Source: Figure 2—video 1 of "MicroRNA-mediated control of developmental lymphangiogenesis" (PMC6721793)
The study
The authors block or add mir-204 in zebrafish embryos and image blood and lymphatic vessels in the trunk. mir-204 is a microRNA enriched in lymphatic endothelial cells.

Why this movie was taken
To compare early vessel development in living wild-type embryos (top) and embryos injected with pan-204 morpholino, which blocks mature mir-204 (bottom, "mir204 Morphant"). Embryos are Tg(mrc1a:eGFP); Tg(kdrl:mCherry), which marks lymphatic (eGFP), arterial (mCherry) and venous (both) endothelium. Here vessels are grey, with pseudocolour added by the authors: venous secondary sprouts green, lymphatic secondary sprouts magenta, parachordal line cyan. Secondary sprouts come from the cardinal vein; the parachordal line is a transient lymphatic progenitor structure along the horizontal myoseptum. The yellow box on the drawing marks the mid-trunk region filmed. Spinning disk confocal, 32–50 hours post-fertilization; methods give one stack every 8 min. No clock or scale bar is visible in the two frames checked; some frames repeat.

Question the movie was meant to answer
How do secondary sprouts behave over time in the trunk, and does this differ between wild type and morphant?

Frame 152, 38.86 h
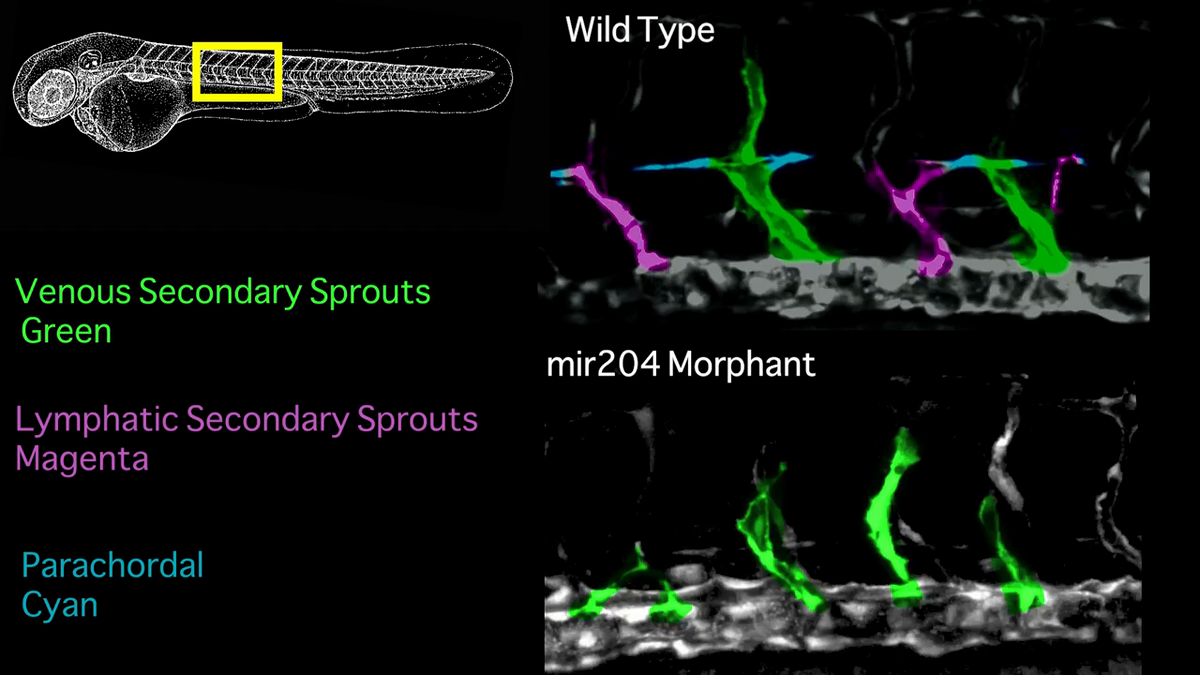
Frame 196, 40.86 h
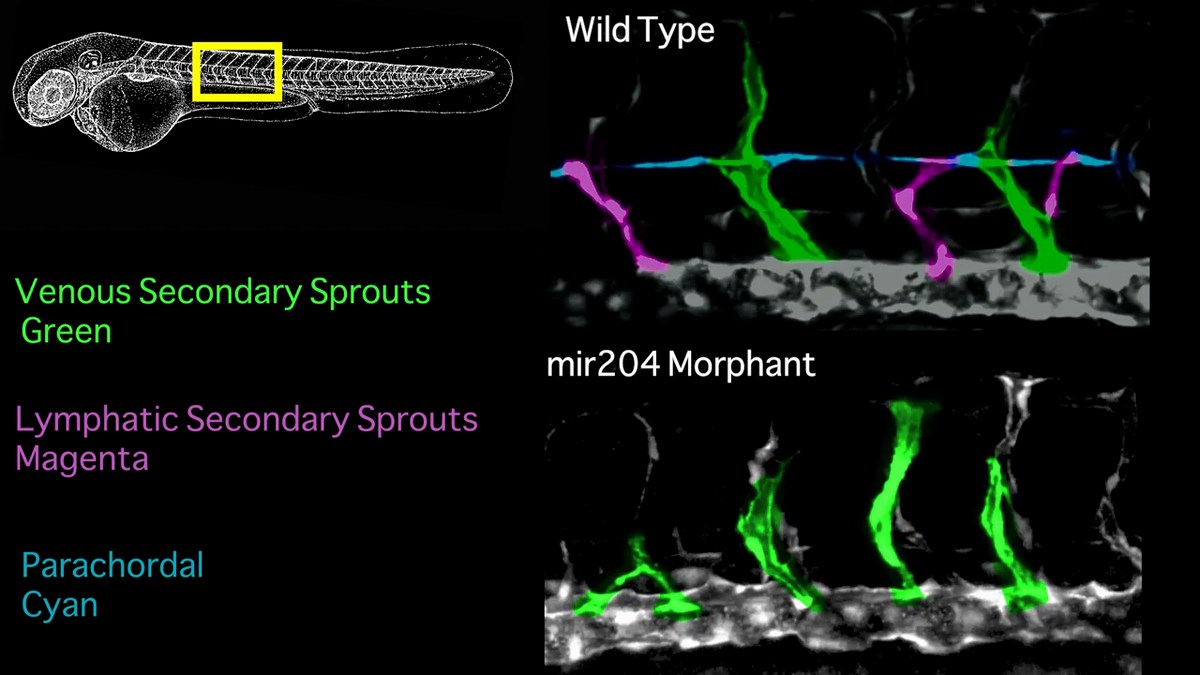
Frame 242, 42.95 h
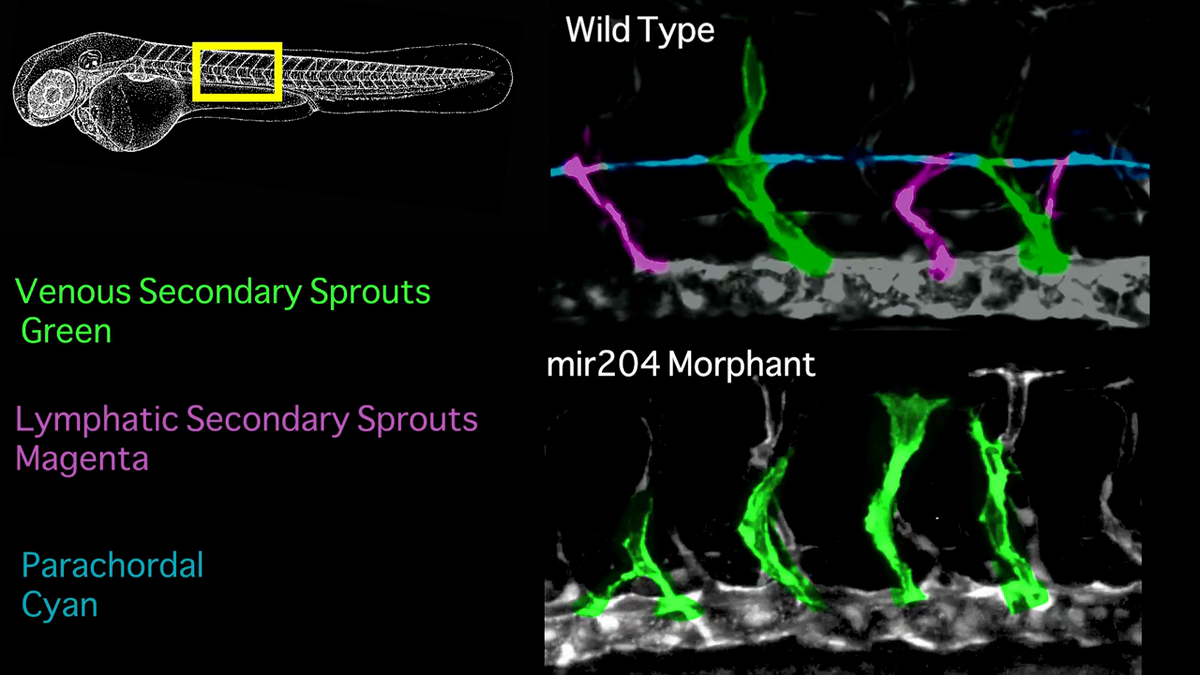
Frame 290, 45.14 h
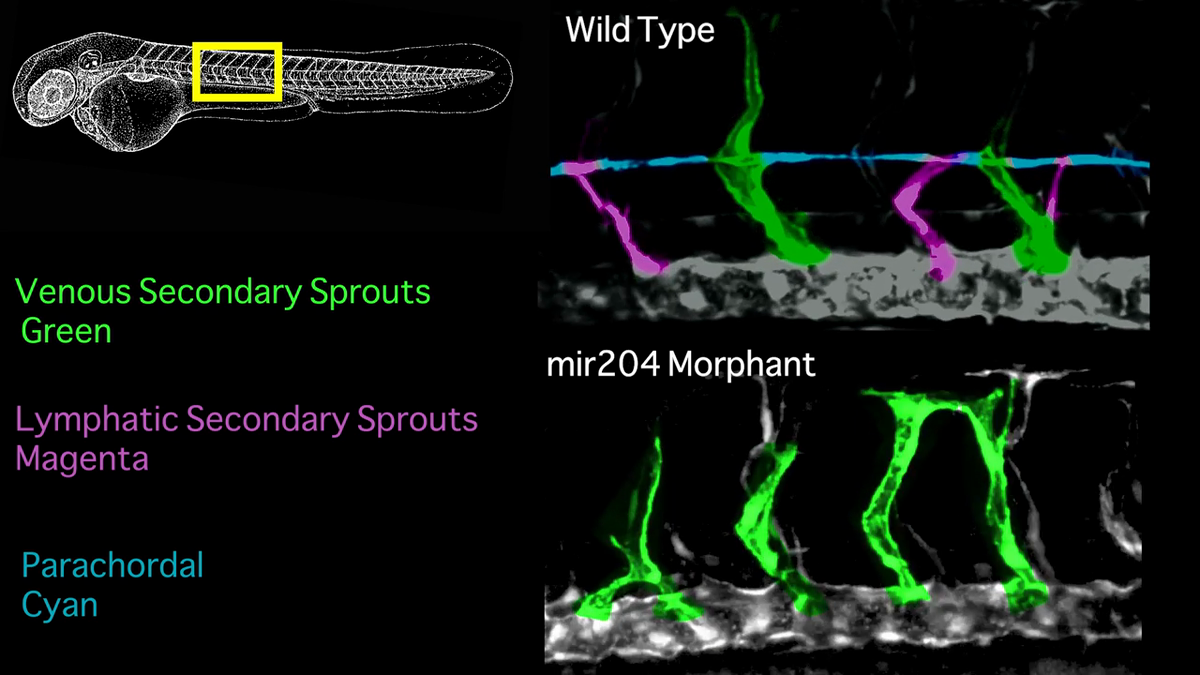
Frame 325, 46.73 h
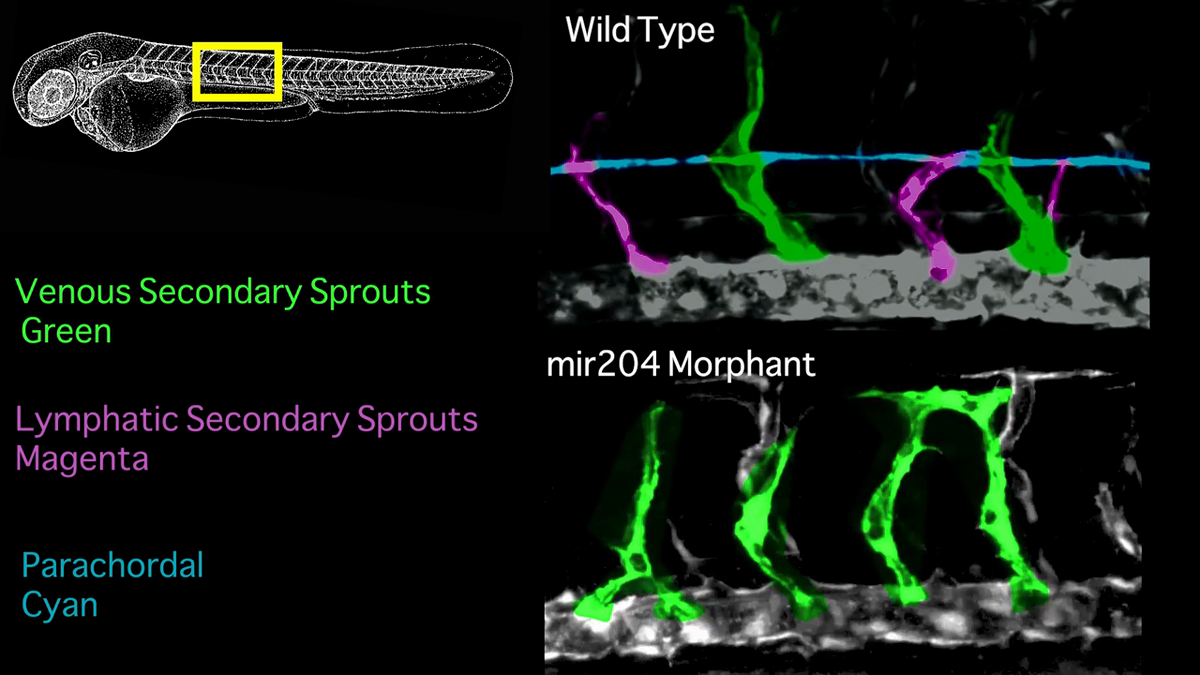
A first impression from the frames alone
The first morphant sprout to leave the vein stalls for hours partway up, is overtaken, then restarts. Seen: this sprout leaves the vein first (about 32.5 h) and is well above the trunk kink by about 37 h. Its tip then gains little height until about 44-45 h and reaches dorsal vessel level only around 48 h. The neighbouring sprout leaves later, passes the same height in about 1-2 h and is at dorsal vessel level by about 40.2 h. Established: normally some secondary sprouts pause and turn at the horizontal myoseptum as lymphatic progenitors, while venous ones join an intersegmental vessel. Inference: the stalled sprout could be a would-be lymphatic sprout that could not turn and later took the venous route, which would be direct evidence for rerouting. The stall is above the kink rather than at it, so delayed anastomosis with its intersegmental vessel is an equally good explanation.

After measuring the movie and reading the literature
Apparent sprout stall may be slow vein conversion
One of four new veins in the treated fish seems to shoot up, creep for about seven hours and restart, but its early "tip" is partly an older vessel that was coloured in, and one of two comparable sprouts in the untreated fish also waits at about the same level.

No test of mechanism was possible: perfusion, arterial identity, cell tracks and fate markers are absent from this coloured projection. What follows concerns one of four morphant sprouts in one embryo.

The first reader saw the earliest morphant sprout climb, halt above the trunk kink, be overtaken and restart, and proposed a frustrated lymphatic sprout taking the venous route.

The green outline does behave this way, although it creeps rather than stops. It reaches 86-89 px by 35.5-37.5 h, 121-125 px at 42-44 h and 174 px at 48 h, while the neighbour crosses 60 to 120 px in about 1.2 h. Slopes are 22, 5.7 and 11.8 px/h. Vein position is stable and repeated images are accounted for.

The outline is colour added by the authors. A dim grey vessel filled this column to about 100 px from the start, and one stationary cell body changes from grey to green between frames 58 and 91. The early lead is thus partly an older vessel being coloured in. The neighbour's column held such a vessel too, so this does not explain the whole difference.

Brighter material rises from 32 px at 35 h to 124 px at 43 h, but I no longer read this as a steadily moving front. At fixed heights of 50-80 px this sprout brightens over about 7 h, the neighbour within 0.1-1.5 h, and the half-rise times here are not ordered by height. Slow brightening in place is possible, so a real pause of the cells is not excluded.

The most likely reading, about 55%, is slow conversion of a primary vessel to vein. An unpainted stem, inferred to be its arterial root, contacts this segment longer than its neighbours. Three-way junctions of this kind are normal intermediates (PMC6737902) lasting 8.9 h on average in published controls (PMC7904002). Two results count against a causal link: stems contact three of four sprouts, including the fast S4, and here contact appears after the plateau begins and persists after the restart.

Rerouting has little direct support. No sideways turn or fate marker is seen, and one of two wild-type venous sprouts waits near parachordal level, rises, falls back, and climbs again after about 46 h. It is an imperfect match, being beside a parachordal line, but it partly meets the reader's refuting condition.

The paper says morphant sprouts fail to stop and contribute to veins; the passages read do not mention a stall, and Fig 2d samples every four hours. The other figures opened are endpoints. What remains is one slow segment, within a known kind of remodelling.

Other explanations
1. Would-be lymphatic sprout rerouted to a vein, about 15%. For: the plateau is near the expected myoseptum height (wild-type parachordal rows y 152-168, about 90-105 px above the vein); the paper reports parachordal loss; lymphatic-fated sprouts also make ISV contacts; my brightness measure cannot exclude a real pause. Against: no sideways turn or parachordal cells seen, no fate marker, and 1 of 2 wild-type venous sprouts (W2) does similarly: green>=60 front 147-155 px above its reference row at 33.5-36.5 h, up to 203 at 40.5 h, back to 174-186 at 42.5-45.5 h, 229 at 49.5 h. W2 falls back and has parachordal beside it, so it is not an exact match.
2. Ordinary spread in venous sprout speed, no special mechanism, about 20%. For: the 4 morphant sprouts start and climb at different times, and Fig 2d is staggered too. Against: S2 alone slows after leading.
3. Labelling only, about 8%. Accounts for part of the early lead. Against: S3's column held grey vessel too, and S2's brightness kinetics differ.
4. Drift, focus or z-loss, about 2%. Vein edge stable; apex stays visible. z-planes unavailable.
The first reader's "delayed anastomosis" is close to the favoured account; the data do not show when anastomosis occurred.

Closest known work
Nearest: PMC6737902 (opened, passages). Most secondary sprouts fuse with the primary ISV into three-way connections that later resolve to vein or artery; at least 77.5% of future arterial ISVs are transiently connected. Same: ISV contact then later resolution. Differs: no mir-204 loss.
PMC7904002 (opened, passages): three-way connections last 8.9 h in controls, 12.4 h and more variable after vash1 knockdown. Same: slow segments in knockdown embryos. Differs: other gene, timed by lumen.
PMC6294260 (opened, passages): venous cells migrate up the ISV and displace arterial cells. Differs: normal embryos and flow manipulations.
PMC8205915 (opened, passages): grb2b mutants lose parachordals while some sprouts still remodel ISVs to veins. Differs: sprouting impaired overall.
PMC6721793: source (opened, passages).
Left as new: only that one mir-204 morphant segment looks slow.

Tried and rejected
Topmost-green-pixel tracking jumps by about 20 px in S2's dim apex, so I used contiguous fronts at three thresholds. The >=210 front drops out late when vessels become hollow.
My first claim, that bright material climbs steadily and so disproves a stall, is withdrawn: the fixed-height rise-time test shows slow brightening in place is possible. That test uses low 20% levels that grey vessel can cross early, so rise times are approximate.
My first stem result, S2 touched in nearly all frames from 38 to 48 h, is narrowed: requiring contact in the upper part of the box gives 0.43-1.0. S1 gave no contact, but its box may miss its base.
Blob tracking suggested an ISV cell moving down from 83 to 46 px; confounded by brightening below, so not used.
Drift and repeated frames do not explain the plateau.

